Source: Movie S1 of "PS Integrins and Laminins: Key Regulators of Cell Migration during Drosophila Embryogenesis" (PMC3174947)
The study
The authors examine caudal visceral mesoderm (CVM) cells, the progenitors of the longitudinal gut muscles, in fixed and living Drosophila embryos, and test what integrins and extracellular matrix components do in their behaviour over the visceral mesoderm.

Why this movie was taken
It is the wild-type reference. A living embryo is filmed during germ band retraction. The 5053A-GAL4 line drives src-GFP, a membrane-tagged GFP, in CVM cells; the single GFP channel is shown in greyscale (bright = GFP). The visceral mesoderm has no marker of its own here. There is one panel, a single confocal focal plane; the image is rotated, leaving black corners. The paper's figures have anterior to the left; the movie's orientation is not stated separately. Opening text is overlaid on the embryo; "WT" and the symbols * and + are position marks and labels added by the authors. Printed total time is 73 min 49 s; frame interval and scale are not given.

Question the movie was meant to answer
Where are the labelled CVM cells over time in a wild-type embryo, and how, if at all, do their position and arrangement change during germ band retraction?

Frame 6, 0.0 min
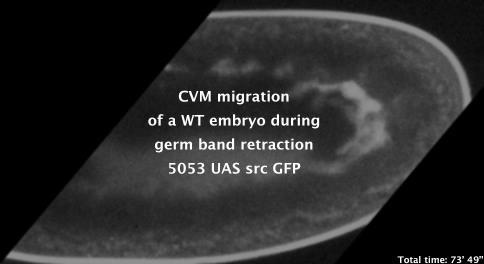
The caudal visceral mesoderm (CVM) cells carry membrane GFP and are the future longitudinal gut muscles. Known from other work, they arise at the caudal end of the mesoderm, split into left and right groups and travel anteriorly over the trunk visceral mesoderm, whose cells become the circular gut muscles and are unlabelled here. FGF signalling through Heartless supports their guidance and survival. Integrins could give these cells traction on a laminin-containing matrix, or help the substrate tissue keep its shape. This wild-type embryo sets the normal course against which such losses can be judged.

At the start, the CVM cells already extend well along a path that bends around the embryo's rounded end, probably the posterior. Most signal lies in a thick, partly merged arc at the bend, with separate clusters strung along one limb and only a faint, short stretch on the other. This hairpin fits a germ band still largely extended, folded over the posterior. If so, the clustered limb is dorsal and trailing, and the faint limb leads ventrally. Gaps may be real or cells outside this single focal plane. The broad haze inside is probably yolk autofluorescence or out-of-focus light. One frame cannot separate crawling from carriage by the retracting germ band.

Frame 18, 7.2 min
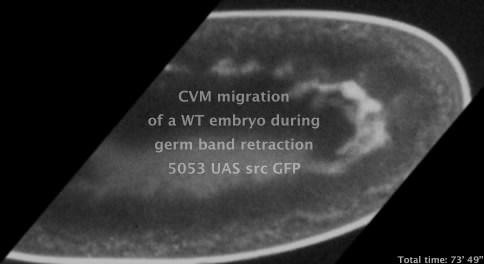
The CVM cells show no visible change: the thick arc at the bend, the separate clusters along the presumed dorsal limb and the faint stretch on the other limb all keep their outlines and positions. The surrounding tissue and central haze are equally fixed, even in fine texture, while only the title fades. A living embryo would hardly stay this still for seven minutes during germ band retraction, because migrating cells usually remodel their protrusions within minutes and the yolk and tissues shift too. The opening image is therefore probably being held under the title, so the nominal 7.2 min should not be read as a pause in migration or as the cells being firmly anchored.

This interval cannot tell whether the CVM cells crawl over the visceral mesoderm or ride with the retracting germ band. The arrangement described at the start remains the baseline.

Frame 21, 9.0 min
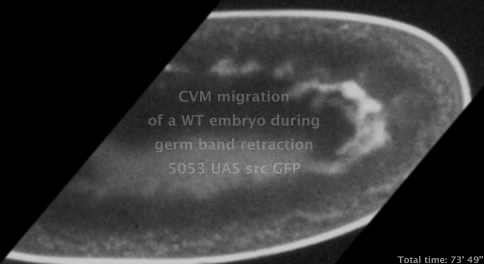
The CVM cells again show no visible change: the arc at the bend, the separate clusters on the presumed dorsal limb and the faint stretch on the other limb keep their shapes and spacing, and the unlabelled tissue around them is just as still. Only the title fades, which supports the earlier reading that one time point is being held. This interval therefore says nothing about how fast the CVM cells move or how firmly they adhere to the visceral mesoderm, and biological time has probably not yet advanced from the starting arrangement.

Once the embryo does move, clusters that change spacing or gain ground on neighbouring tissue would point to crawling, whereas an arc that shifts together with the surrounding germ band would point to carriage by retraction.

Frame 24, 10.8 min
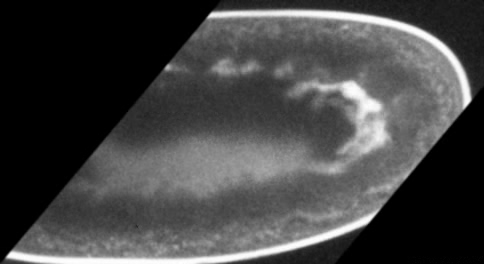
The CVM cells still have not visibly moved. The arc at the bend, the clusters on the presumed dorsal limb and the short ventral stretch keep their shapes and spacing, and the tissue around them is unchanged. The GFP looks stronger, but the eggshell edge and unlabelled tissue brighten with it as the title overlay clears, so this is not new src-GFP expression. The same time point is probably still being held.

The unobscured view does sharpen the baseline. Within the arc, the membrane-tagged GFP forms a lacy pattern with darker gaps, as expected if several CVM cells are packed against one another, though single cells cannot be resolved. Toward the ventral limb the arc thins into a strand that ends near the diffuse central haze, probably yolk, which could hide faint cells farther ahead. The apparent front is therefore only a minimum estimate of how far the CVM has advanced.

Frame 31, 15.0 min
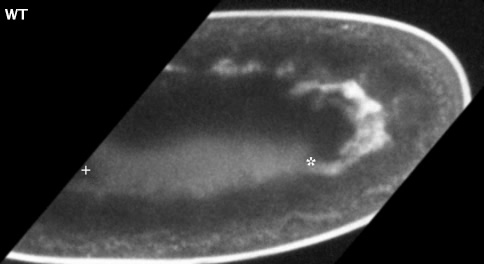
The CVM cells now show their first small changes, so live recording has probably begun after the held opening image. The arc keeps its overall course around the bend, but its membrane outline is subtly remodelled toward its ventral end, as if cells were adjusting contacts and protrusions. The clusters on the presumed dorsal limb keep nearly the same spacing and edge slightly posteriorly together with the unlabelled tissue above them, while tissue on the ventral side edges slightly anteriorly. This opposed drift is what retraction around the bend would produce, though so short a step is only a hint.

The asterisk the authors added sits at the tip of the ventral strand, supporting its reading as the leading end; the plus lies well ahead, perhaps as a position reference. That tip has not clearly advanced, so crawling and carriage remain unseparated. CVM cells, unlabelled tissue and haze all dim together, so the dimming does not report a change in src-GFP expression.

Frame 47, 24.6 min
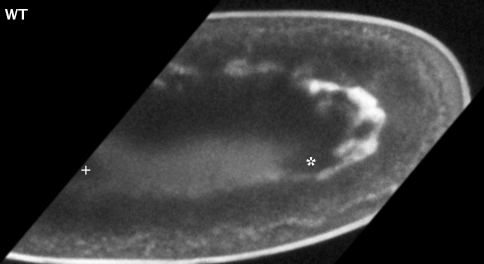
The CVM cells are now clearly in motion, and their column is loosening as it rounds the bend. The clusters on the presumed dorsal limb and the dorsal end of the arc shift steadily toward the posterior, while more labelled cells come into view behind them. The unlabelled tissue just above the clusters moves the same way at nearly the same pace, so the retracting germ band is probably carrying these cells. Within the arc a small gap opens early and keeps widening between the dorsal cells and the ventral group, which stay joined by a thin outer strand of membrane. Neighbours are probably pulling apart while keeping some contact, though cells leaving this single plane could contribute.

The bright ventral tip creeps slightly anteriorly, but unlabelled ventral tissue also drifts anteriorly by a similar or smaller amount, so this is not yet evidence of crawling. The widening gap shows that the column does not move as one rigid block; local stretching of the substrate could account for it. Ahead of the tip a faint thread runs along the receding haze, possibly a leading protrusion or previously hidden cells, or just the yolk border.

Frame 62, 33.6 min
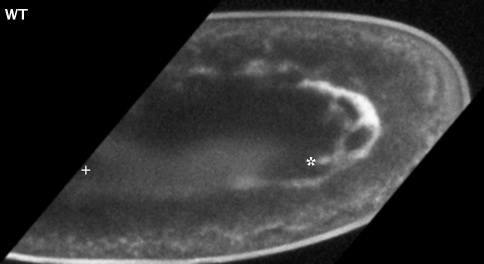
The ventral CVM cells are now advancing anteriorly, spreading from a compact group into separate, thinner files. The inner prong gradually reaches the asterisk, while the outer strand passes it and draws out into a long, dim process. Probably the leading cells elongate and extend protrusions while keeping contact with those behind, although dimming could also mean cells leaving this focal plane. The faint thread ahead persists and ends in a spot that moves anteriorly more than twice as fast as the unlabelled ventral tissue nearby, favouring a protrusion or hidden leading cell over mere yolk border, though the haze recedes with it.

At the bend, the gap opens into a loop bounded by slender membrane strands, and a second, smaller space opens dorsal to it. The dorsal clusters keep moving posteriorly in step with the tissue above them, but the dorsal end of the arc does not follow; it thins and stretches slightly toward them, narrowing the space between.

The ventral tissue also drifts anteriorly, so part of the advance could be carriage. The faster front makes active rearrangement likely on top of it, but with the visceral mesoderm unmarked, movement relative to the substrate remains unproven.

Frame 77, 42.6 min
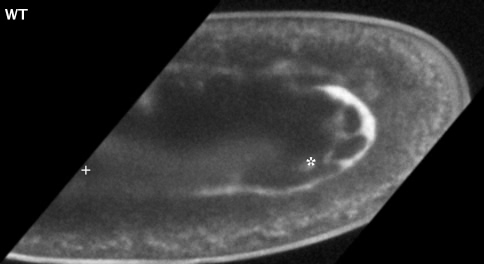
The leading CVM cells now form one thin, continuous ventral file that lengthens anteriorly well past the asterisk, extending faster in the second half of the interval. The faint thread seen earlier has joined this file and brightened while the haze dimmed, so it was probably CVM membrane rather than yolk border. The front advances about twice as fast as the unlabelled ventral tissue, which also moves anteriorly; cells are probably elongating and moving in single file, although some may simply have entered this focal plane.

Behind them, contacts are being remodelled. The inner strand linking the dorsal and ventral parts of the arc parts early, leaving a shrinking stub, while the outer membrane connection persists and a second loop becomes well defined dorsally. By the end a very faint strand again reaches from the stub toward this loop, so the contact may have re-formed or re-entered the plane. The inner prong at the asterisk fades.

The arc's dorsal end, which lagged before, now moves posteriorly, and the clusters continue at the pace of the dorsal tissue, as expected for carriage. A diffuse bright body also enters from the anterior within the dark interior and drifts posteriorly; it could be internal gut tissue. The bend itself stays almost in place, so cells seem to pass around it, rear shortening as the front extends.

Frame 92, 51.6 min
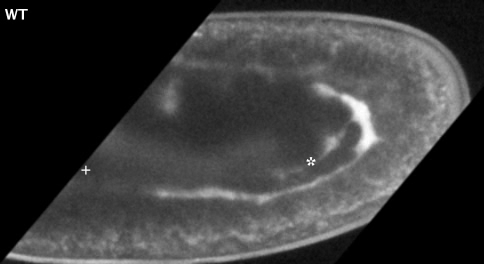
The CVM cells are now drawing out into two roughly parallel files. The ventral file advances steadily toward the plus, and a bead on its thin outer strand, probably a cell body or membrane swelling, travels anteriorly and flattens while the arc's bend barely shifts. The unlabelled tissue beneath also flows anteriorly, but the bead outpaces it by about a third to a half and the file's tip moves about twice as fast, which favours active migration on top of carriage, although the visceral mesoderm itself remains unmarked. Late on, a kink farther forward in the file grows a tiny ventral spur.

The inner file sharpens too. Its strand lengthens past the asterisk around a bright node, while the cross-link to the outer file thins and breaks, merging the two gaps. Reappearance of signal beyond the asterisk suggests that the earlier fading inner prong had left the plane rather than withdrawn. In other work, CVM cells follow the dorsal and ventral margins of the trunk visceral mesoderm (PMC10508689), so these files may be doing the same.

The thick arc shifts ventrally, and a dimmer lobe emerges at its dorsal end on a narrow neck, probably a trailing cell still in contact. Late on, the arc grows a short posterior spike, possibly a protrusion or an attachment.

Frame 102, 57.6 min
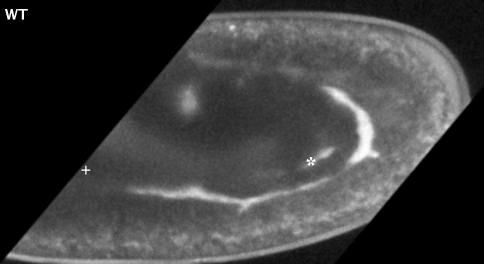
The CVM cells of the ventral file continue anteriorly toward the plus, and the file is separating from the cells behind. Its tip moves fastest, a swelling ahead of the small ventral spur follows, and the spur at the kink moves slowest, so the file both moves forward and stretches. The spur merely keeps pace with the unlabelled ventral tissue beside it, whereas the swelling and tip outrun theirs: the front probably crawls while its rear is carried, although the visceral mesoderm is unmarked. The strand joining the file to the thick arc thins until little signal bridges them, meaning that contact has become very fine, has broken or has left this plane.

The inner node loses its visible tether to the arc early, then narrows into a spindle that creeps toward the asterisk, as an elongating, migrating cell might. The faint signal beyond it fades again, perhaps out of focus.

The arc's dorsal lobe loses its narrow neck and becomes a smooth, tapering tail that follows posteriorly, so the trailing cell was probably drawn in rather than left behind. The posterior spike shifts ventrally at the pace of the tissue it points into, so it could be an attachment to that moving tissue as well as a free protrusion. Dorsal tissue moves posteriorly, so retraction continues.

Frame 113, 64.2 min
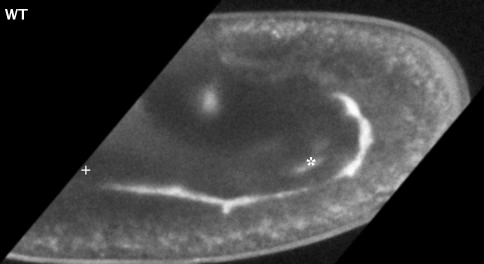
The CVM cells of the ventral file keep moving anteriorly toward the plus, but not all in the same way. The swelling and the kink with its ventral spur advance at almost exactly the speed of the unlabelled ventral tissue just outside them, so carriage by the ventral germ band could explain most of their transport. The tip advances about one and a half times as far as the spur and roughly three times as fast as the slower tissue ahead, so the front still stretches forward and is the best candidate for active crawling. The spur lengthens early and then travels with the tissue it projects into, so it could be a protrusion, a contact with another cell or an attachment to that moving tissue.

The blunt end of the dorsal tissue, probably the tail end of the germ band, sweeps posteriorly, as does the diffuse bright body inside the embryo. Tissue thus flows posteriorly on the dorsal side and anteriorly on the ventral side, as expected for retraction around the bend.

Behind, the arc loses its posterior spike early, and its ventral end reaches toward the file, with only a faint trace between them. Its outline becomes lobed, perhaps as packed cells begin to separate. The inner spindle slides past the asterisk as it dims, suggesting anterior movement while partly leaving this plane.

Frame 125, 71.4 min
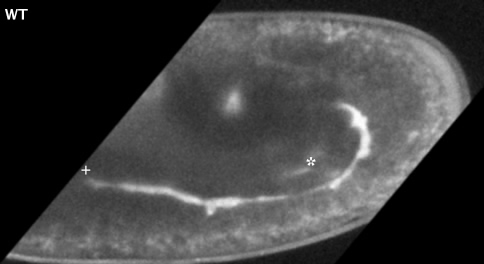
The leading CVM cells of the ventral file have now all but reached the plus, so the asterisk and plus probably mark the front's start and finish. The tip has slowed and no longer outruns the spur, so the file is still travelling forward with little further stretching. The spur advances at nearly the speed of the unlabelled ventral tissue beneath it, so germ band flow could carry that part of the file; the tip still gains somewhat on the slower tissue ahead. The membrane just behind the spur thickens, perhaps a following cell body closing up on those ahead.

The arc is now feeding toward the file. Its ventral end reaches anteriorly and thins, leaving a small knob at its front, and a very fine thread links it to the file. This favours a stretched or out-of-plane contact over a complete break, though a new protrusion could also bridge the cells. The arc's dorsal tail curls around the bend behind them, consistent with packed cells stringing out into single file.

The inner spindle creeps anteriorly, thinner and dimmer. Dorsal tissue and the internal bright body still drift posteriorly while ventral tissue flows anteriorly, so retraction is acting on both limbs; crawling adds to it at the front at most modestly in this interval and remains unproven without a substrate marker.

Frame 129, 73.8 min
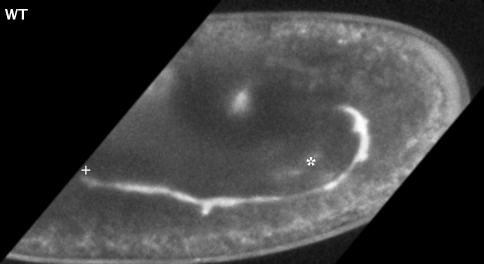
The leading CVM cells finish the recording level with the plus, after a small further anterior advance. This supports the asterisk and plus as start and finish marks, although the file now meets the edge of the recorded area and cells farther ahead would be missed. The spur still moves no faster than the unlabelled ventral tissue beneath it, so the file's late transport can largely be explained by the flowing germ band.

Behind, the arc keeps feeding in. Its front knob slides anteriorly and flattens into a tapered swelling, as a cell body elongating into the file might, while the fine thread ahead persists. The dorsal tail edges ventrally around the bend. The inner spindle creeps anteriorly and fades, probably leaving this plane.

The internal bright body still drifts posteriorly. Overall, wild-type CVM cells have gone from a packed arc to a thin, nearly continuous file during retraction. Carriage by tissue flowing around the bend plus active advance at the front, which outran that tissue for much of the recording, fits best. The balance between them is not settled, and this movie cannot show integrin-dependent traction.

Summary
CVM cells, the future longitudinal gut muscles, migrate over the trunk visceral mesoderm; other work implicates FGF guidance (PMC3634451). Integrin binding to laminin could provide traction. Here the cells change from a packed arc into a thin, nearly continuous file while the germ band retracts. Label times are nominal, because the opening image is held until just before 15.0 min; if the printed total covers only the moving part, each step is about 45 s. By 24.6 min dorsal clusters move posteriorly with the tissue around them as gaps open within the arc. From 33.6 to 42.6 min ventral cells draw out anteriorly into a file, its front moving about twice as fast as the ventral tissue, and one inner connection parts. By 51.6 min an inner strand runs beside it. Around 57.6 min the ventral file stretches away from the arc, leaving little visible connection. From 57.6 to 73.8 min its spur moves at the speed of the adjacent ventral tissue, while its tip, ahead of that tissue until about 64.2 min, slows and ends level with the plus. The arc feeds in behind. Retraction probably carries dorsal cells and much of the ventral file; crawling probably adds to the advance of the front.

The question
The movie answers it partly. It clearly shows where labelled cells lie within this plane: a thick arc around the presumed posterior bend with dorsal clusters and a short ventral strand (10.8 min), an opened arc with ventral strands (33.6 min), a long ventral file separated from the arc (57.6 min), and a nearly continuous file reaching the plus (73.8 min). Anterior advance and thinning are therefore clear. The cause is less so: unlabelled tissue flows posteriorly on the dorsal side and anteriorly on the ventral side, in the same directions as the labelled cells. Only the front clearly outruns its neighbours, and the visceral mesoderm itself is unmarked, so crawling and carriage are not fully separated. Cell numbers, absolute speed, the contralateral group and any cells beyond the recorded edge remain unknown.

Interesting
First, the ventral file grows a short side spur at about 50 min and carries it anteriorly to the end, at the pace of the tissue it points into. It could be a lateral protrusion, a contact with another cell or an attachment to that tissue. I am confident that it travels with the tissue, but not what it is. Volumetric imaging with mosaic membrane and actin labels would tell.

Second, the file's front outruns the ventral tissue while the file stretches, then slows until front and spur advance alike, and the arc later catches up. Leading cells might pull followers through fine contacts, or the flowing substrate might bring them up. Confidence is moderate, because strands may leave the plane. Tracking nuclei in three dimensions, cutting the link with a laser and marking the visceral mesoderm in a second colour would test for pulling and substrate motion.

Third, a diffuse bright body enters the dark interior at about 37 min and drifts posteriorly until the end, opposite to the file. It could be yolk, gut tissue or GFP-expressing cells outside the CVM. The drift is clear, the identity unknown. Embryos without GFP would test for autofluorescence, and gut markers for tissue identity.

